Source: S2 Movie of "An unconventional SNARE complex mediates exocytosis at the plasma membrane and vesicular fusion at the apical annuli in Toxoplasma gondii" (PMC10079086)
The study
The authors tag SNARE proteins, which drive fusion of vesicles with membranes, with an auxin-inducible degron (AID*). Adding the auxin IAA degrades the tagged protein, and they test what this does to growth and vesicle traffic in this intracellular parasite.

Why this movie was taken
It is the IAA-present partner of a movie in which IAA was washed out. Intracellular 12HA-AID*-TgStx21 parasites stably express FKBP-EGFP-TgRab11A (green, marks TgRab11A-positive vesicles). They were cultured with IAA for 24 h to deplete TgStx21, then imaged live directly, without washout. Single panel, 12 frames. The blue channel and the red rectangle are not explained for this movie. The caption gives "imaging speed 0.2 fps"; it is unclear whether this is acquisition or playback speed, and no clock or scale bar is visible in the first and last frames.

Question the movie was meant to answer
How is the TgRab11A signal distributed in the parasites while IAA remains present, and does its pattern or brightness change over time?

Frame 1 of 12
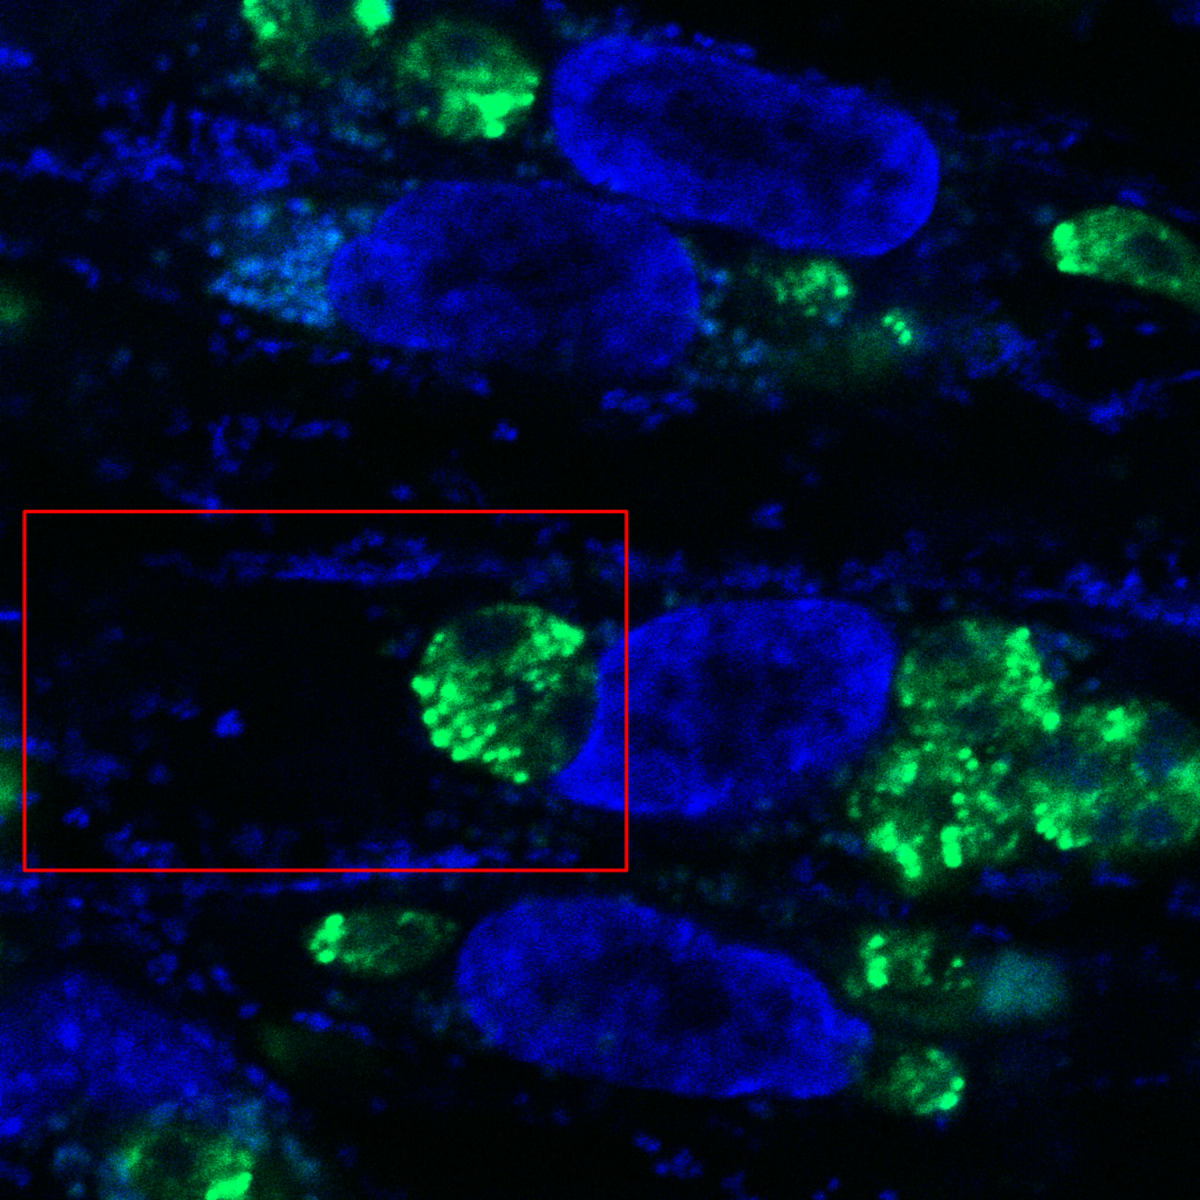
Toxoplasma parasites are growing inside host cells, each normally sealed in a parasitophorous vacuole. The large oval bodies beside them are probably host nuclei, and the scattered cytoplasmic specks may be host organelles, but that channel is unexplained. In other work, Rab11A vesicles carry material to the parasite surface, supporting dense-granule secretion, membrane supply and daughter-cell completion (PMC7255593, PMC2622761). A Rab directs and helps tether a vesicle; SNAREs on the vesicle and target membrane then zip together to fuse them. TgStx21, presumably one such SNARE, should be largely degraded after 24 h in IAA, although depletion itself is not visible here. The movie asks how TgRab11A membranes behave while it stays absent.

At this moment TgRab11A is strongly clustered on membranes, over a weaker, diffuse cytoplasmic pool. In the boxed vacuole, pressed against a host nucleus, the marker sits in two domains: a long arc of puncta on the edge facing away from that nucleus, some in short rows running inward, and a compact cap across the vacuole from the arc. Dark pockets that exclude the marker could be parasite nuclei or other organelles. Neighbouring parasites also hold peripheral clumps, so the pattern is widespread. This would fit vesicles that reach the periphery but fail to fuse, yet normal vesicle pools, overexpression of the reporter or general parasite stress could also contribute, and one frame cannot separate arrested vesicles from ones in rapid turnover.

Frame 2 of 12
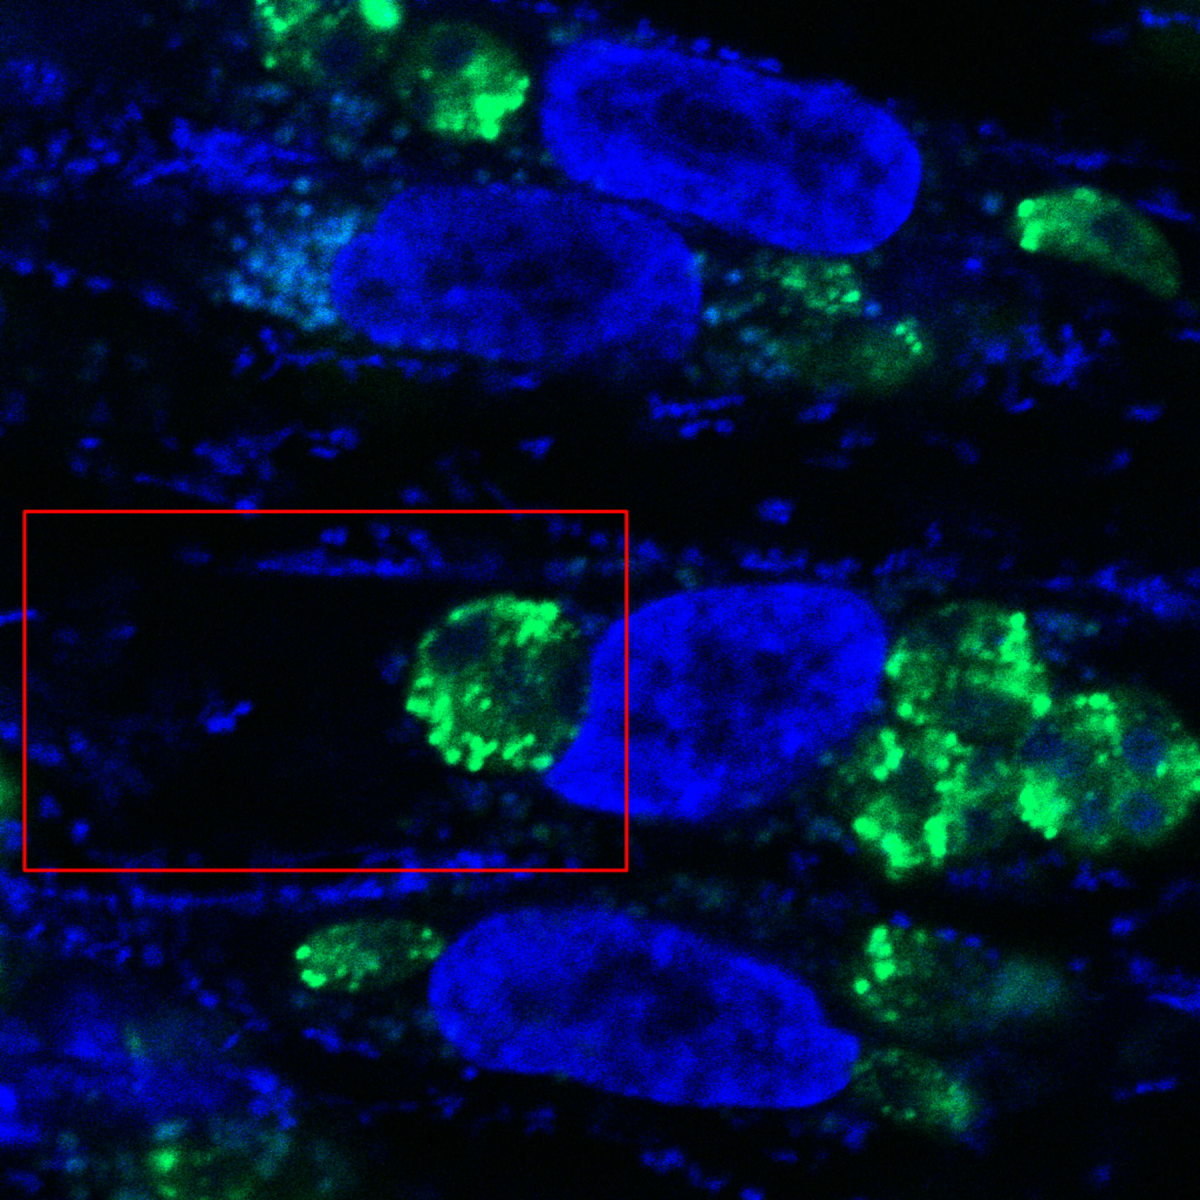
The parasites keep their TgRab11A in bright clusters, but the clusters are being rearranged rather than frozen. In the boxed vacuole, the short inward rows have thinned and the outer arc has become a more continuous band of merged-looking clumps, while the cap opposite has broadened. The arc, the cap and the dark pockets all turned the same way around the vacuole, by roughly 20 degrees, so part of the change is the parasites rotating as a unit inside their host cell. The neighbouring parasites likewise keep coarse peripheral clumps in new groupings. Vesicles may also be crowding at the periphery without fusing, as expected if TgStx21 is needed for a late fusion step, but a slightly different optical plane could hide the inner rows, and individual vesicles cannot be followed between frames.

Host organelles have also changed arrangement and host nuclei have shifted, so the host cells remain dynamic and the gap between frames is probably longer than a few seconds. The nucleus beside the boxed vacuole brightened by about two-thirds in the unexplained channel, as if a DNA dye were still being taken up. The round marker-free pockets in the large neighbouring group now show faint signal there too, making parasite nuclei more likely. Total TgRab11A shows no consistent rise or loss across parasites.

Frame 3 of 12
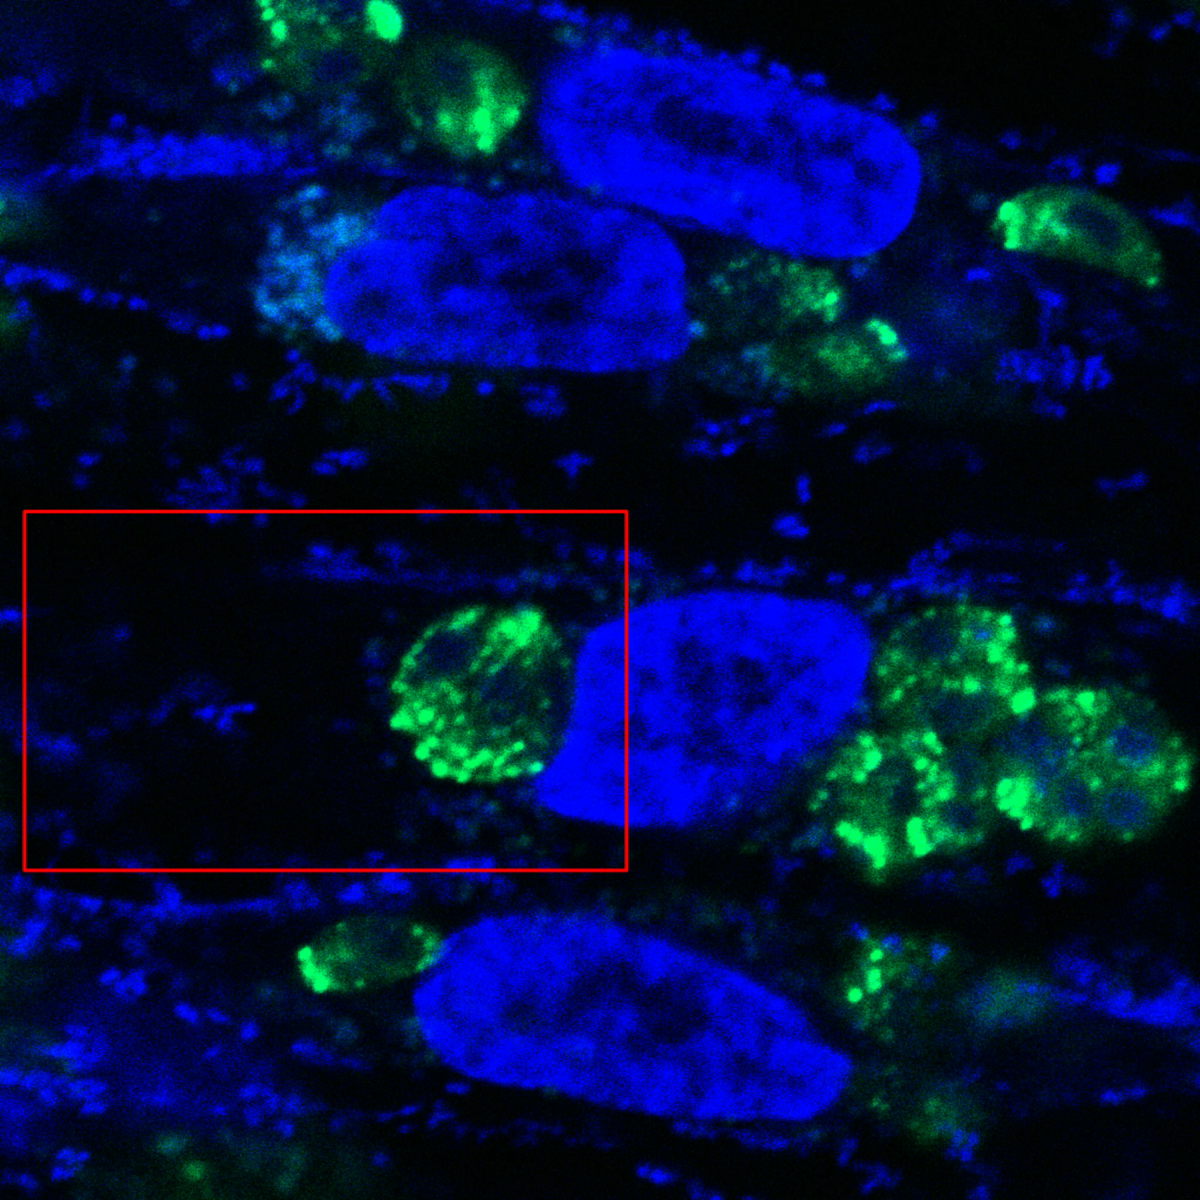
The parasites keep TgRab11A on clustered membranes, and the finer arrangement in the boxed vacuole has opened up again. The band along its outer edge now resolves into separate puncta and short rows pointing inward, and an oblique streak runs inward from the opposite cap, between two marker-poor pockets. The more continuous band in the last frame was therefore not a step in steady merging; vesicle shuffling or a change of optical plane could explain both states. The streaks may be vesicles lined up along cytoskeletal tracks, since in other work Rab11A vesicle movement depends on actin and resembles the myosin F-driven movement of dense granules (PMC7255593), or they may follow the border between two parasites.

In the large neighbouring group, the biggest clumps stay in much the same places, as expected if membranes are held up there, although a stable storage or recycling site would look similar. The boxed vacuole and its adjoining host nucleus shifted together, so the host cell carried the parasites. Of the two parasites beside the lowest host nucleus, the lower one dimmed sharply while its neighbour kept bright puncta, which is probably loss of focus.

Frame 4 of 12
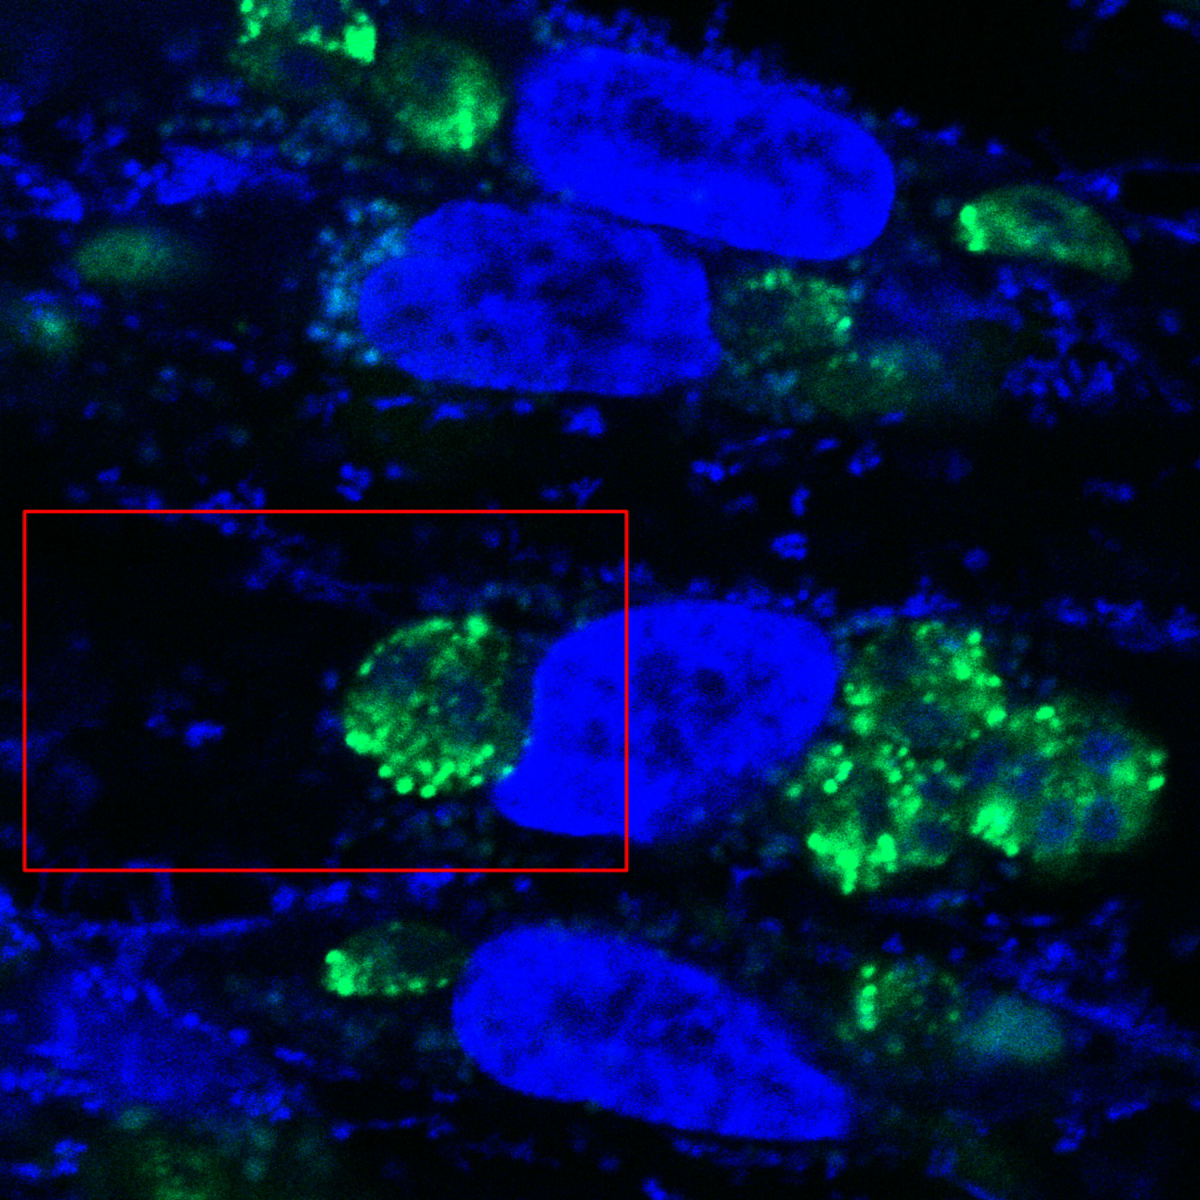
The parasites still concentrate TgRab11A in peripheral clusters, and the largest sites persist while the membranes between them rearrange. In the boxed vacuole, the outer edge keeps its puncta and inward rows, but the patch opposite has shrunk and the oblique streak has broken into faint specks. That loss could mean vesicles dispersed from a temporary alignment, or that the focal plane shifted, since other parasites have come into or gone out of view.

Two isolated elongated parasites each keep a bright cluster at one end while the signal at the other end weakens. Vesicle material is probably retained at one pole, though whether this pole is apical or basal cannot be told. Persistent clusters fit a block at docking or fusion without TgStx21, but steady exchange of vesicles through a fixed site would look the same.

Neighbouring host nuclei moved in opposite directions, carrying adjacent vacuoles with them, so the host cells are moving independently rather than the whole field drifting.

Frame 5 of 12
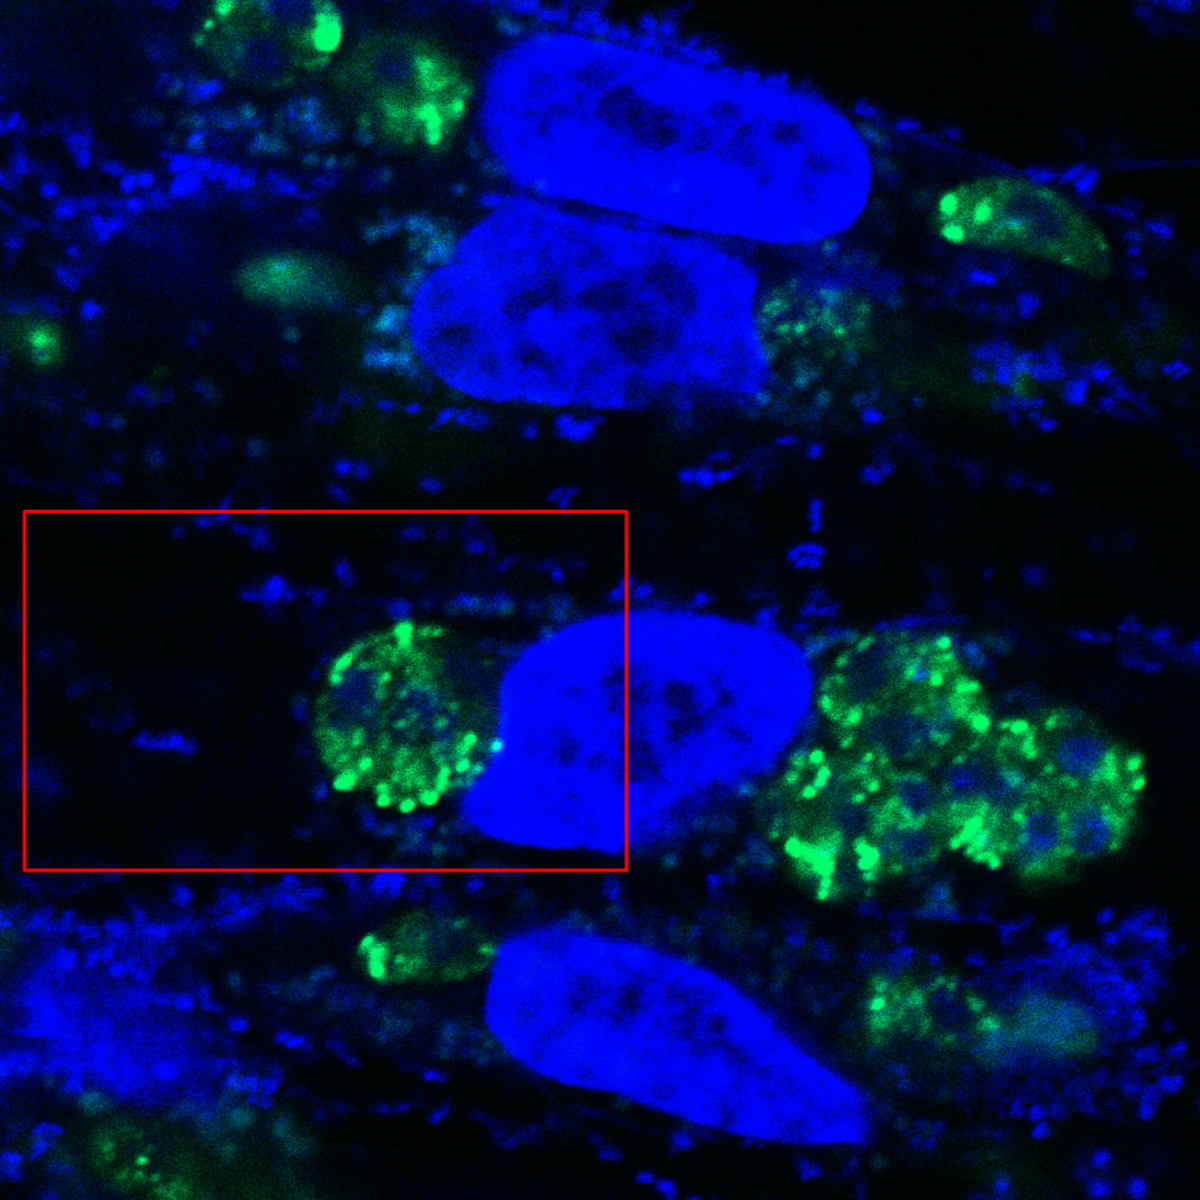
The parasites still hold TgRab11A at their periphery, and the boxed vacuole is turning within its host cell with its clusters on board. Its arc, cap and nucleus-like pockets all rotated the same way by about 25 degrees, bringing the leading end of the arc, as separate puncta, to the side that touches the host nucleus, while fine specks remain inside. Puncta on that side are therefore mostly the old arc carried round, not new recruitment. The elongated parasite on the far side of the upper host nuclei keeps its marker at the same end, but its main cluster now resolves into two or three spots. Large clumps therefore probably consist of several vesicles or compartments held close together, not one fused body, though a small focal shift could also separate them.

The large neighbouring group keeps its biggest clumps, consistent with stalled fusion without TgStx21 but not proof of it. Its marker-free pockets show clearer signal in the unexplained channel, strengthening their reading as parasite nuclei. The middle host nucleus slid opposite to the nuclei on either side of it, and its end beside a vacuole became indented, probably by contact. That vacuole's weaker rim likely reflects a new optical plane.

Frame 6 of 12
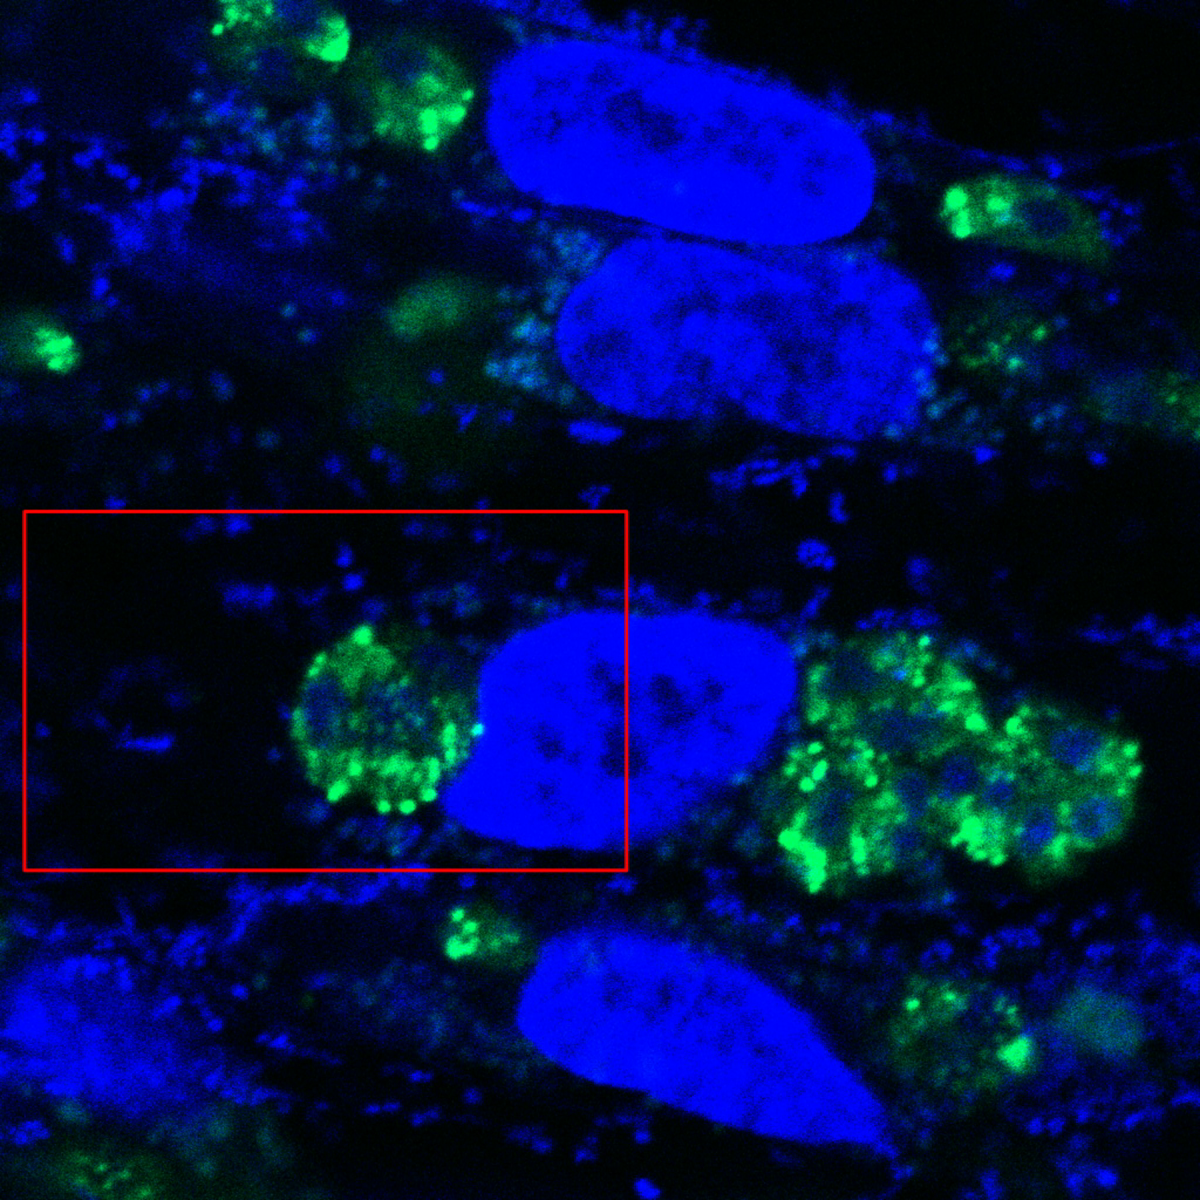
The parasites keep TgRab11A clustered at their periphery, with no sign of dispersal into the cytoplasm while IAA remains. The boxed vacuole has turned a little further the same way, about 65 degrees since the first frame, so its arc of puncta now runs up to the contact with the host nucleus. Short inward rows have thickened behind the arc, while the opposite cap, carried round to the side away from that nucleus, looks more diffuse. A bright spot where the vacuole meets the host nucleus persists as both shift together. Both domains have kept their places relative to the nucleus-like pockets, so they are anchored in the parasites even as the whole vacuole rotates. The large neighbouring group keeps its main clumps, so retention sites outlast the local shuffling. That fits vesicles held before fusion without TgStx21, though a stable recycling site remains possible. A large clump newly visible in the lower vacuole may be vesicle crowding or a new optical plane.

The middle host nucleus slid far toward its adjacent vacuole's side, carrying that vacuole and nearby granules, and its indented end rounded out, so the dent was temporary or plane-dependent. Those granules show in both channels and travel with the nucleus, so they are probably autofluorescent host lysosomes, not parasite TgRab11A vesicles.

